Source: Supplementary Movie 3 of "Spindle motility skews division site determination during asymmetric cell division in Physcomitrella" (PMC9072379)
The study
The authors study TPX2, a microtubule-associated protein, in the moss Physcomitrium patens (Physcomitrella). They make lines with altered TPX2 genes and film cell division in living tissue.

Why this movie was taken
It compares the first, asymmetric division of the gametophore initial (the stem cell of a leafy shoot) across lines. Four panels, left to right: GH (control); TPX2 1-4 (frameshifts in TPX2-1 to TPX2-4); TPX2-5 HM (the same background with strongly reduced TPX2-5 expression); and TPX2-5 HM + LatA (latrunculin A, which depolymerises actin; the text indicates 5 µM). Microtubules (mCherry-tubulin) and chromosomes (tagged histone H2B) are labelled in the same colour, shown in grey, so they cannot be told apart by colour. Actin is not labelled. Spinning-disk confocal z-stacks (20 µm, 2.5 µm steps) were taken every 5 min and the best focal plane is shown; the printed clock runs from 0 to 90 min. The GH panel is blank in the last frame; the paper does not say why. Scale bar 10 µm.

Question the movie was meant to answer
Where in the cell are the spindle and the division site in each line, and does latrunculin A make any difference?

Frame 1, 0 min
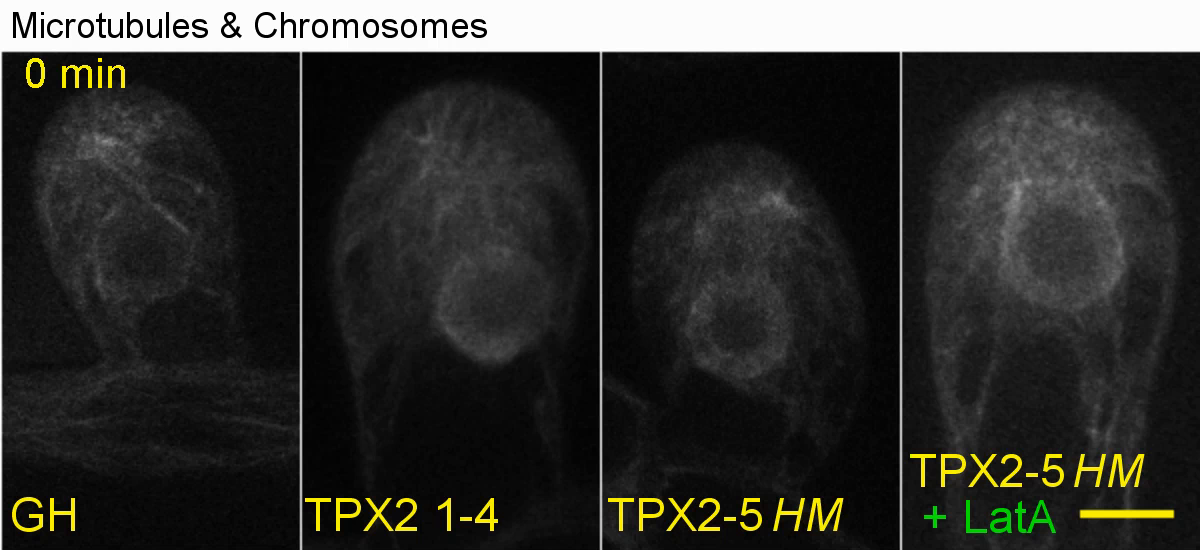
Each panel shows a gametophore initial, the cell that founds a leafy shoot, bulging from a protonemal filament; in GH the parent filament's lengthwise microtubules run beneath it. The initial normally divides asymmetrically, across a tilted plane, into unequal apical and basal cells. Moss cells here lack centrosomes, so microtubules nucleate around the nucleus and chromatin. In other work on early buds a transient cloud of cytoplasmic microtubules beside the nucleus, the gametosome, helps set the main spindle axis [PMC7961494]. The spindle gives way to a phragmoplast, which builds the new wall, so spindle position can set division position. TPX2 promotes spindle microtubule assembly in many organisms. The experiment asks whether losing it changes where the spindle sits, and whether any change needs actin.

All four cells are still before nuclear envelope breakdown: each has a round nucleus, with no condensed chromosomes or spindle. In GH a thin rim of microtubules surrounds a dark nucleus. In TPX2 1-4 and TPX2-5 HM the bright shell is about 2–3 µm thick and lies inside the nuclear edge, so it is probably mostly histone-labelled chromatin around a dark nucleolus. Microtubules run through the dense apical cytoplasm, while dark, probably vacuolar, space lies basally. Bright apical patches in GH, TPX2 1-4 and TPX2-5 HM could be gametosomes, suggesting prophase is near; the LatA cell is brightest along its nuclear rim instead. Nuclear position already varies, so later spindle positions must be judged against each cell's own start.

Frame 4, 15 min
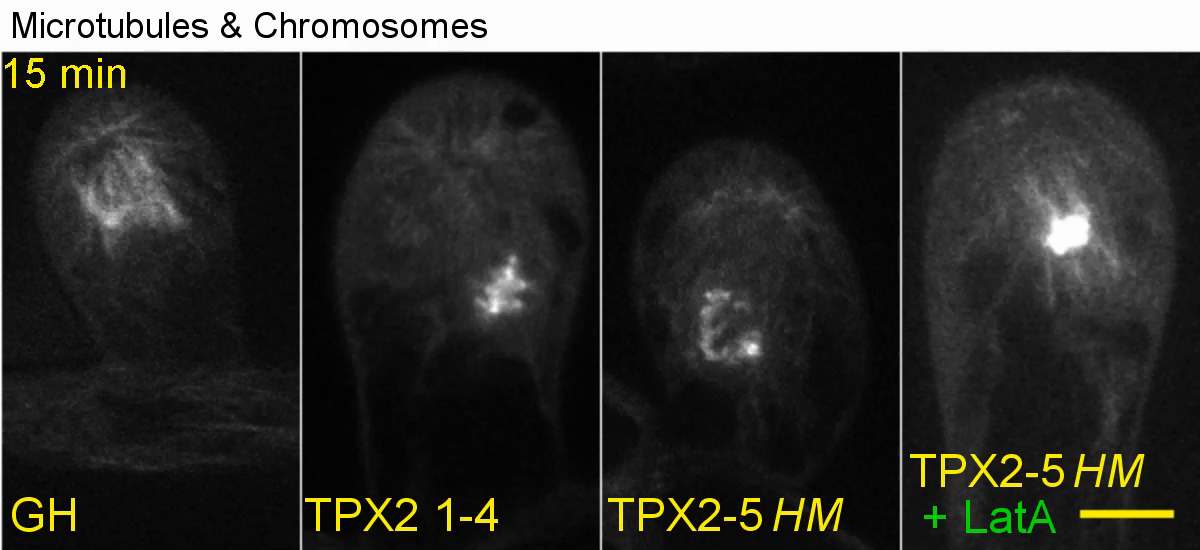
All four cells enter mitosis between 10 and 15 min: the nuclear outlines disappear, so the envelopes have probably broken down, letting tubulin reach the chromatin. GH organises the most extensive spindle array, a broad, tilted mesh of microtubules in which no chromosomes stand out. Its nucleus had already moved about 3 µm apically before breakdown, and the spindle forms at this higher position.

TPX2 1-4 and TPX2-5 HM instead assemble few visible microtubules around irregular, bright clusters, probably condensed chromosomes in prometaphase; in HM they form an open ring. This fits weaker early spindle assembly when TPX2 is reduced. The comparison is uneven, because bright histone dominates these cells and not GH, and a small phase difference could also contribute. Their clusters lie close to where each nucleus sat, while apical microtubules persist, well separated from the chromosomes.

The LatA cell has a compact bright mass with fibres extending both apically and basally. It carries the same reduced TPX2-5 as HM, so low TPX2-5 alone does not explain HM's sparse fibres; this cell may simply be slightly further on. No spindle has yet moved far, so any role for actin remains untested.

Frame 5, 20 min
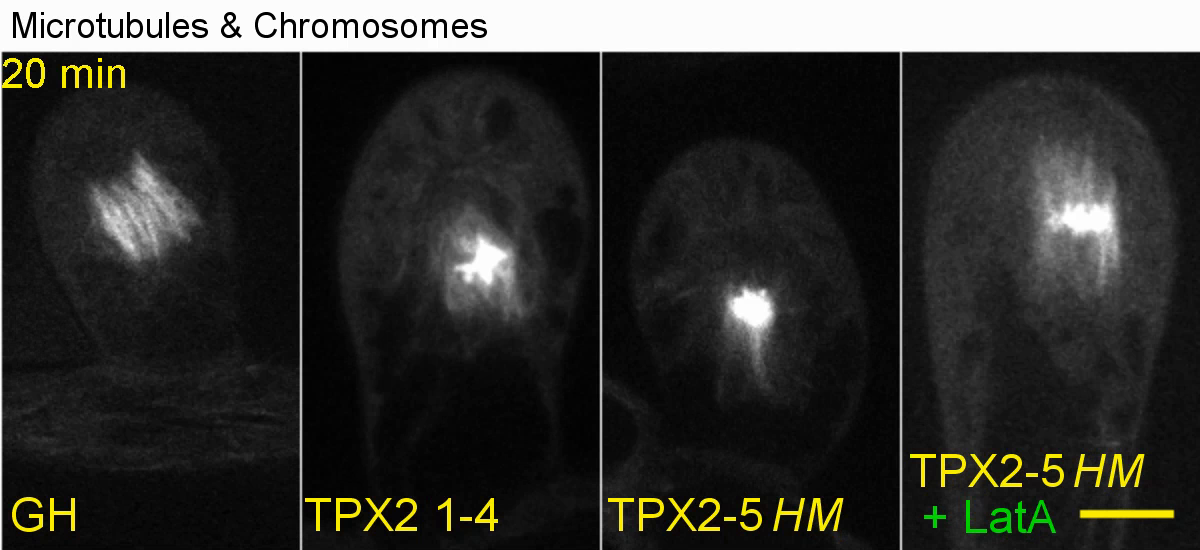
The cells are turning loose prometaphase arrays into spindles, and they differ in how far they have got. GH has packed its mesh into a compact, tilted spindle of parallel bundles in the upper half of the cell, with no distinct chromosome plate visible. In the LatA cell the chromosomes have lined up as a transverse plate between apical and basal bundles, so it looks like metaphase: neither low TPX2-5 nor LatA blocks bipolar assembly here.

The other two lag. TPX2 1-4 now has fibres around a star-shaped chromosome mass, and in TPX2-5 HM the open ring has gathered into a compact clump with fibres mainly on its basal side. Microtubule assembly was therefore delayed rather than abolished, probably sustained by chromatin and other nucleation pathways.

As the spindles form, the apical microtubules fade, perhaps releasing tubulin. The chromosome masses shift apically by roughly 2–3 µm in TPX2 1-4 and HM, and slightly less with LatA, but gathering alone could explain part of this.

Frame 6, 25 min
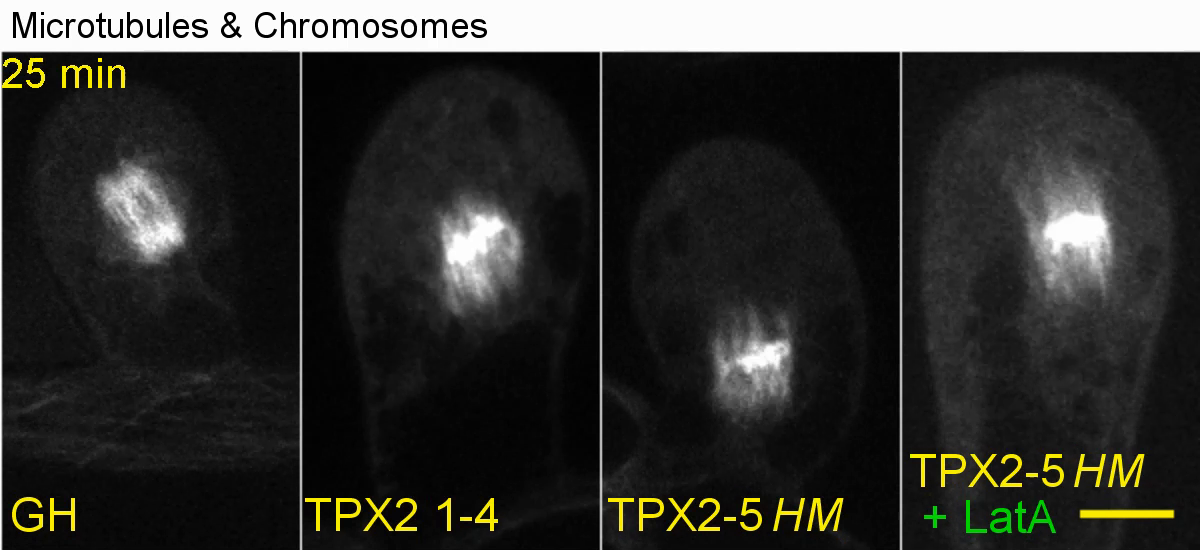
The TPX2-5 HM spindle moves through its cell as it becomes bipolar: its chromosomes shift about 5 µm basally while the cell outline stays put. This reverses the small apical shift of the previous interval and far exceeds what gathering alone would explain. The new spindle occupies the region its basal fibres reached at 20 min, so those fibres may link it to a pulling force, perhaps actin-based. Asymmetric spindle growth could also contribute.

Reduced TPX2 therefore permits bipolar assembly but may weaken whatever holds the spindle in place. HM and TPX2 1-4 have caught up, with fibres on both sides of a chromosome plate, so both look near metaphase. The HM plate is tilted only about 15° from transverse, but the TPX2 1-4 plate is tilted about 40°, so its division is already oblique. TPX2 1-4 has drifted about 2 µm apically. The LatA plate stays transverse and moves only about 1 µm basally, consistent with actin dependence, but this is one cell at one interval.

GH stays in the upper half, its spindle narrowed into a tilted band with bright parallel edges; this could be early anaphase, but chromosomes and microtubules cannot be separated here.

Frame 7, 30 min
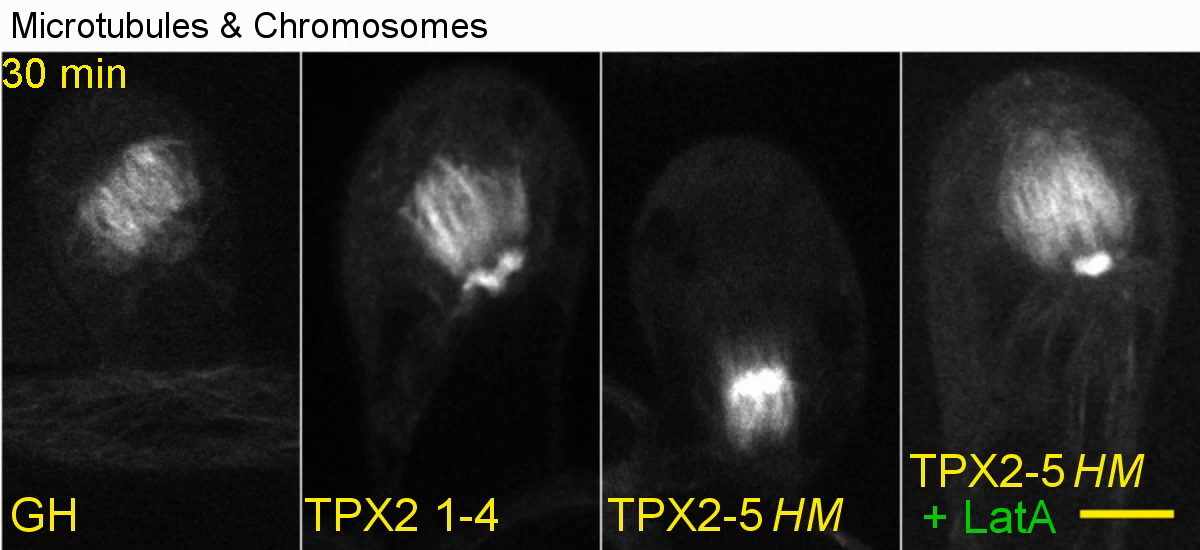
The TPX2-5 HM spindle keeps travelling basally while still at metaphase. Its chromosome plate moves about 3 µm further, slower than before, and its basal fibres now reach toward the cell base. Continued movement of plate and fibres together favours displacement of the whole spindle over uneven growth, though its apical half has also shortened and dimmed.

The other three cells have left metaphase. GH, probably already in anaphase at 25 min, now has a broad, tilted microtubule array that looks like an early phragmoplast, still in the upper half. TPX2 1-4 and the LatA cell have similar arrays with a bright chromosome mass at the basal edge, displaced about 3–4 µm from the former plate; the apical sister set is not distinct, perhaps out of focus. The LatA fibres have also swung by roughly 15° from their metaphase direction, so a transverse plate is giving rise to an oblique phragmoplast even with the drug. Microtubules also extend from the LatA basal mass toward the cell base.

Both phragmoplasts remain apical, so the LatA cell has segregated its chromosomes without HM's large basal shift. This supports an actin-dependent pull, but HM's longer metaphase may also allow more travel.

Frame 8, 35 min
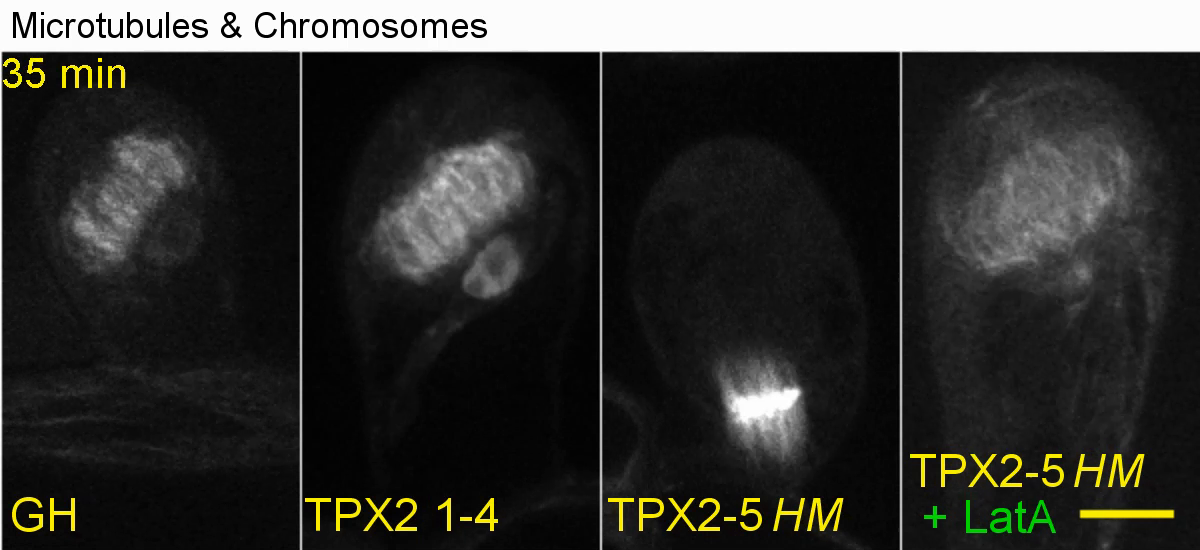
The TPX2-5 HM spindle is still in metaphase and still moving basally: plate and fibres shift together by another 2 µm or so, which further supports transport of the whole spindle. Its chromosomes now form a sharper, wider plate, so alignment improves during travel. Metaphase has lasted about 10 min, perhaps because attachment or tension is slow to satisfy the spindle checkpoint.

The other cells are in telophase or cytokinesis. The TPX2 1-4 phragmoplast widens obliquely from roughly 12 to 18 µm, probably as microtubules are added at its edges, while its basal chromosomes become a rounded nucleus with a dark centre, possibly a nucleolus. GH has a shorter-fibred, tilted phragmoplast beside a faint basal daughter nucleus.

The LatA phragmoplast also widens and becomes more tilted, so this early expansion tolerates the drug. It is dimmer and less ordered, and its basal chromatin has faded; decondensation or focus could explain the latter. It remains apical.

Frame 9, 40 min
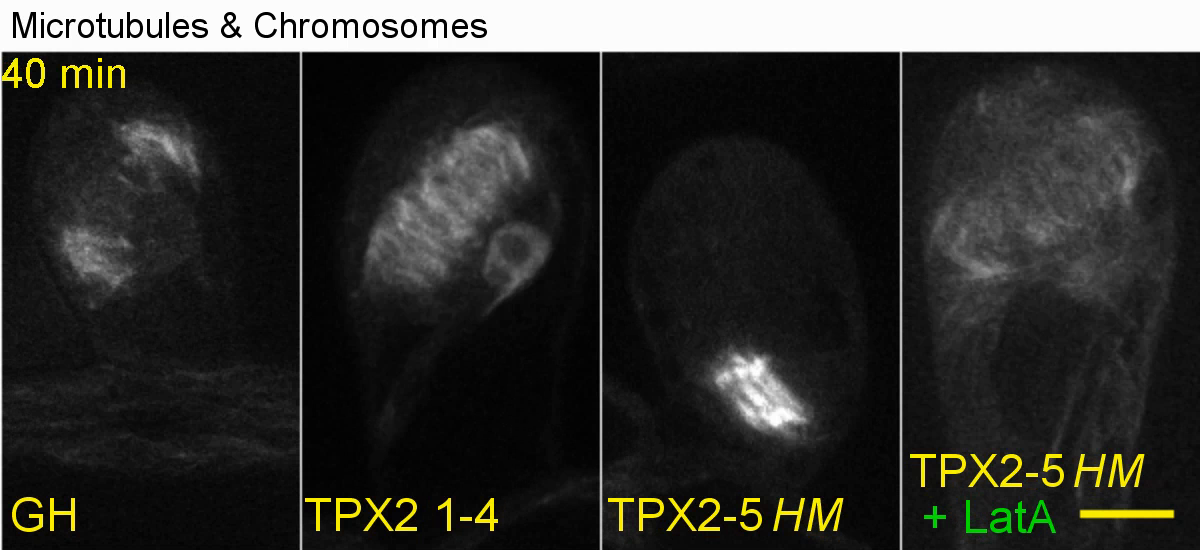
The TPX2-5 HM cell has now left metaphase near its base: the sharp plate is gone, replaced by a compact, oblique array of bright streaks, probably late anaphase or an early phragmoplast. The streaks run about 40° from the previous spindle fibres, so the division axis has probably swung as the chromosomes separated, although separate sister sets cannot be clearly made out. The array's centre has stopped descending and sits about 1 µm above its last position. Basal travel therefore ended around anaphase onset, perhaps because the cell base blocked it or the pulling force was released.

The GH phragmoplast has opened into two bright patches near opposite cell sides, as expected for a ring in section: central microtubules disassemble behind the new cell plate while the margins grow outward. The LatA phragmoplast likewise spans most of the cell, dimmer centrally and brighter at its edges, so expansion still tolerates the drug. TPX2 1-4 retains a filled phragmoplast, and its basal daughter nucleus enlarges around a dark probable nucleolus, with a microtubule tail pointing basally.

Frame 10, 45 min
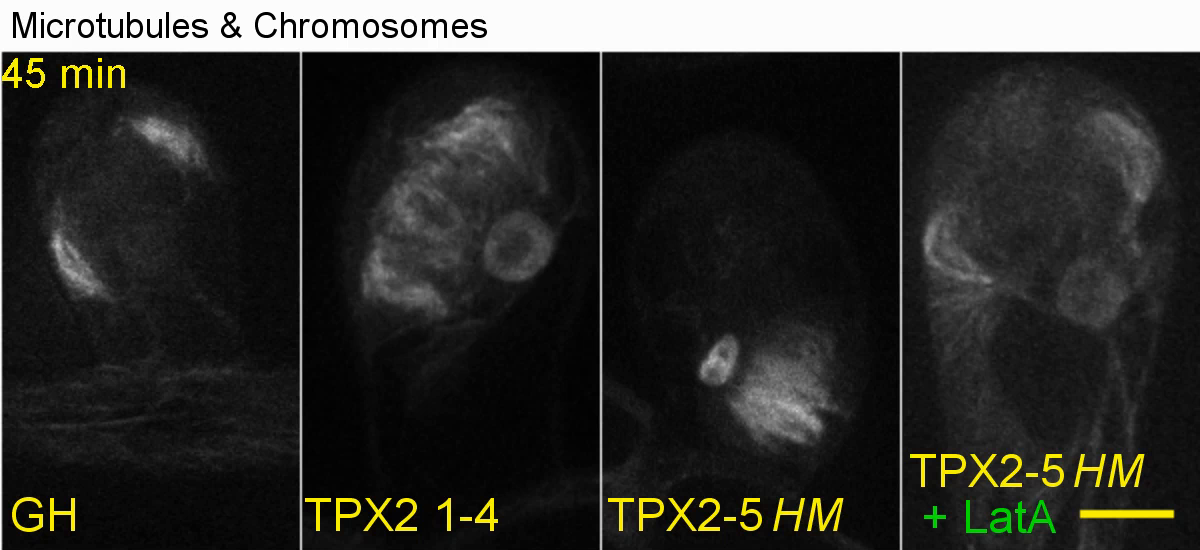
The TPX2-5 HM cell is now in telophase at its base, and a probable daughter nucleus shows how the division is oriented. A compact bright oval, probably re-forming chromatin, lies beside a broad phragmoplast whose microtubules fan away from it toward the opposite basal flank. The second daughter nucleus is not visible. A new wall would form across these fibres, so it should be oblique, tilted by roughly 40–55°, rather than following the nearly transverse metaphase plate. This supports the swing of the division axis as the descent ended. The tilt itself is close to that of the GH and TPX2 1-4 phragmoplasts, so what is abnormal here is chiefly the basal position. The array's centre has shifted about 3 µm sideways but not apically.

The other three keep their apical division sites. The GH phragmoplast edges narrow and move apart from about 14 to 17 µm, nearing the cell sides, while the TPX2 1-4 phragmoplast begins clearing centrally. With LatA, two curved edges reach opposite sides and a round basal nucleus is now visible, so neither expansion nor nuclear reassembly is blocked.

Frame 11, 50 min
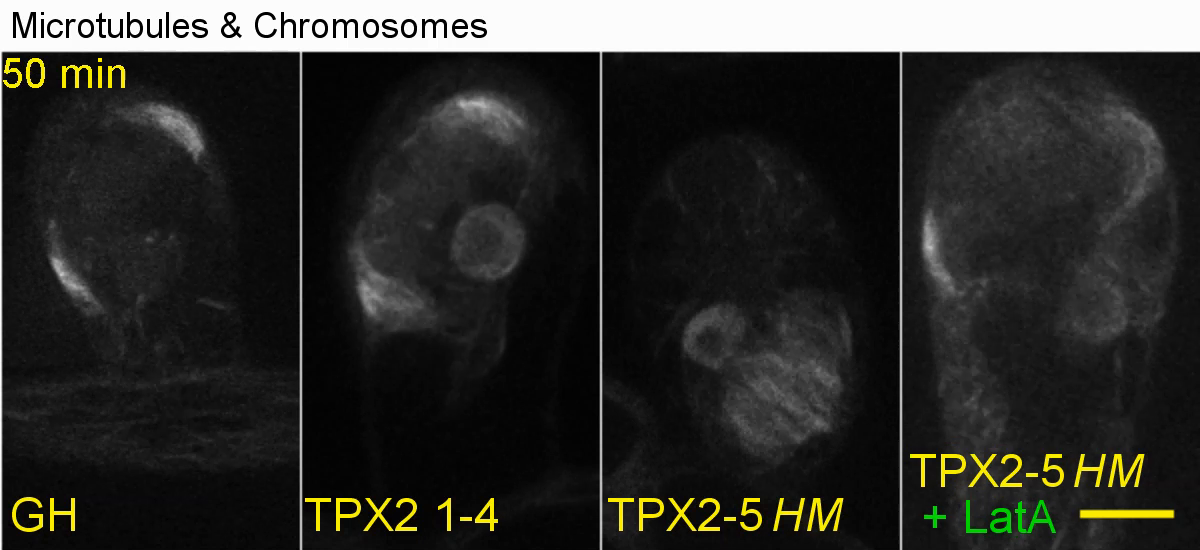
The TPX2 1-4 cell has now reached the ring stage GH reached 10 min earlier. Its phragmoplast has lost the central microtubules and kept two bright margins, near the apex and on the opposite flank, so the new wall should be oblique and apical. Its basal daughter nucleus swells slightly and moves about 3 µm toward the division plane.

The TPX2-5 HM cell is still building outward at its base. Its phragmoplast lengthens from roughly 14 to 18 µm but remains filled with oblique fibres, reflecting its later anaphase. The compact oval beside it has become a larger round nucleus with a dark centre, which confirms it as a re-forming daughter nucleus. Faint microtubules return to the apical cytoplasm, probably as mitosis ends.

GH and LatA are finishing: their margins thin against the cell sides, suggesting arrival at the cortex. One LatA margin bends toward the basal nucleus, perhaps because edge guidance is imperfect without actin, though its site stays apical.

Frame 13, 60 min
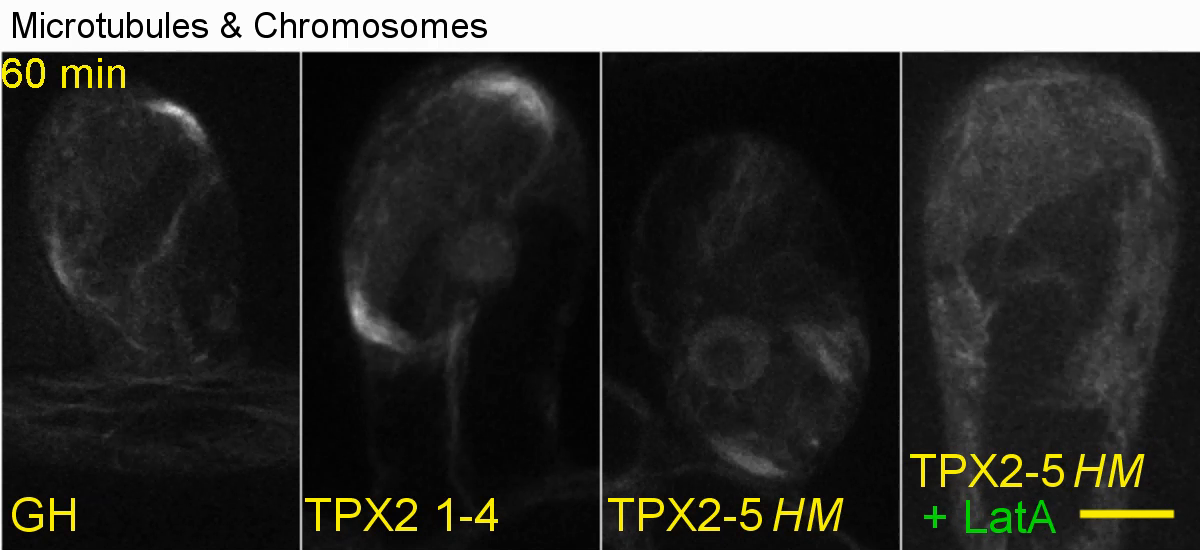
The TPX2-5 HM phragmoplast reaches the ring stage between 55 and 60 min, about 20 min after GH. Its central fibres vanish, leaving one margin on the basal flank and one at the cell base, roughly 14 µm apart. These margins predict an oblique wall, tilted about 50° much as in GH, but cutting off a basal corner and leaving the apex with the visible nucleus. That nucleus swells from about 6.5 to 8.5 µm, while microtubules thicken in the apical cytoplasm, consistent with a return to interphase.

The TPX2 1-4 margins spread from about 22 to 28 µm along the cortex; its nucleus dims, probably leaving focus, above a strengthened basal microtubule bundle. GH margins thin as fine interior microtubules return.

With LatA, both margins have largely disassembled by 60 min, suggesting that cytokinesis is ending at an apical site. The margin that had bent inward lay along the cortex by 55 min; actin and myosin VIII guide phragmoplast expansion in moss [PMC4171706], but here any lapse was brief. The LatA basal nucleus then leaves the division plane: at 55 min a bright microtubule bundle runs from it toward the cell base, and by 60 min the rounded mass that probably contains it lies about 4 µm lower. This basal movement proceeds despite the drug, so it may be microtubule-based.

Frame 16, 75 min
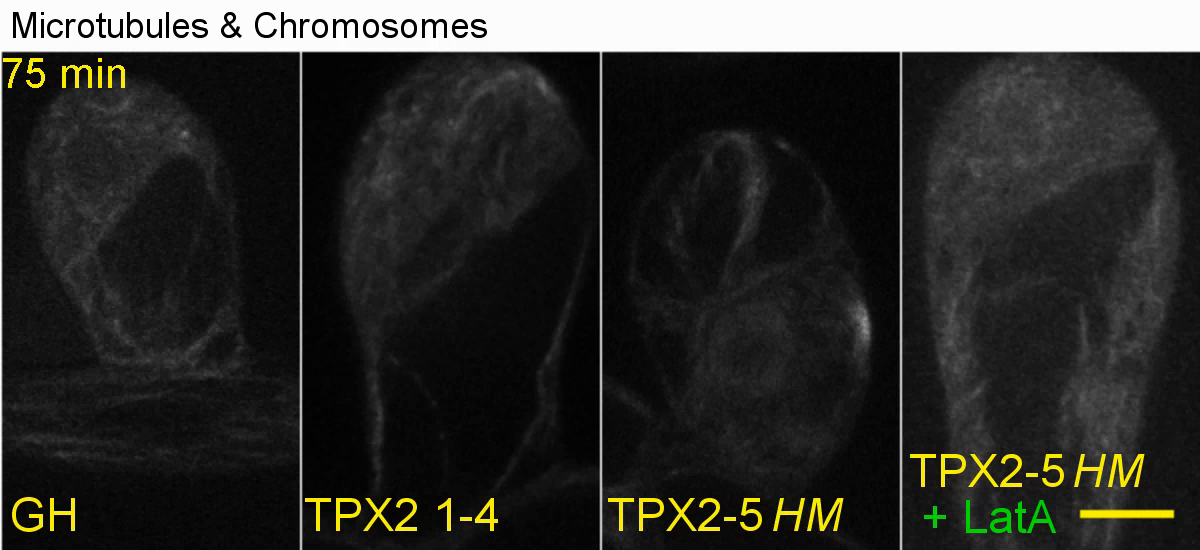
Cytokinesis is ending in GH, TPX2 1-4 and the LatA cell, and the daughters now differ in content. Each has a dense, tubulin-filled apical cell separated by a straight oblique boundary, probably the new wall, from a dark, probably vacuolar basal cell with peripheral microtubules. These boundaries follow the planes their phragmoplasts predicted. The LatA boundary is sharp by 65 min; in TPX2 1-4 the flank margin disappears by about 70 min and the apical one is nearly gone at 75, as fine interphase microtubules spread. The probable LatA basal nucleus descends roughly another 5 µm by 70 min and then stops against one flank, so the vacuolar space now separates it from the new boundary.

The TPX2-5 HM cell finishes later and its contents look inverted: the nucleus, now larger and fainter, sits in dense basal cytoplasm, while thick microtubule bundles surround dark, probably vacuolar space at the apex. Its basal phragmoplast margin has faded. The flank margin has narrowed against the cortex about 3–4 µm nearer the apex than at 60 min, so the ring was still expanding, but the wall itself is not distinct.

The LatA cell thus resembles GH in having an apical division site, supporting actin-dependent displacement, though from single cells.

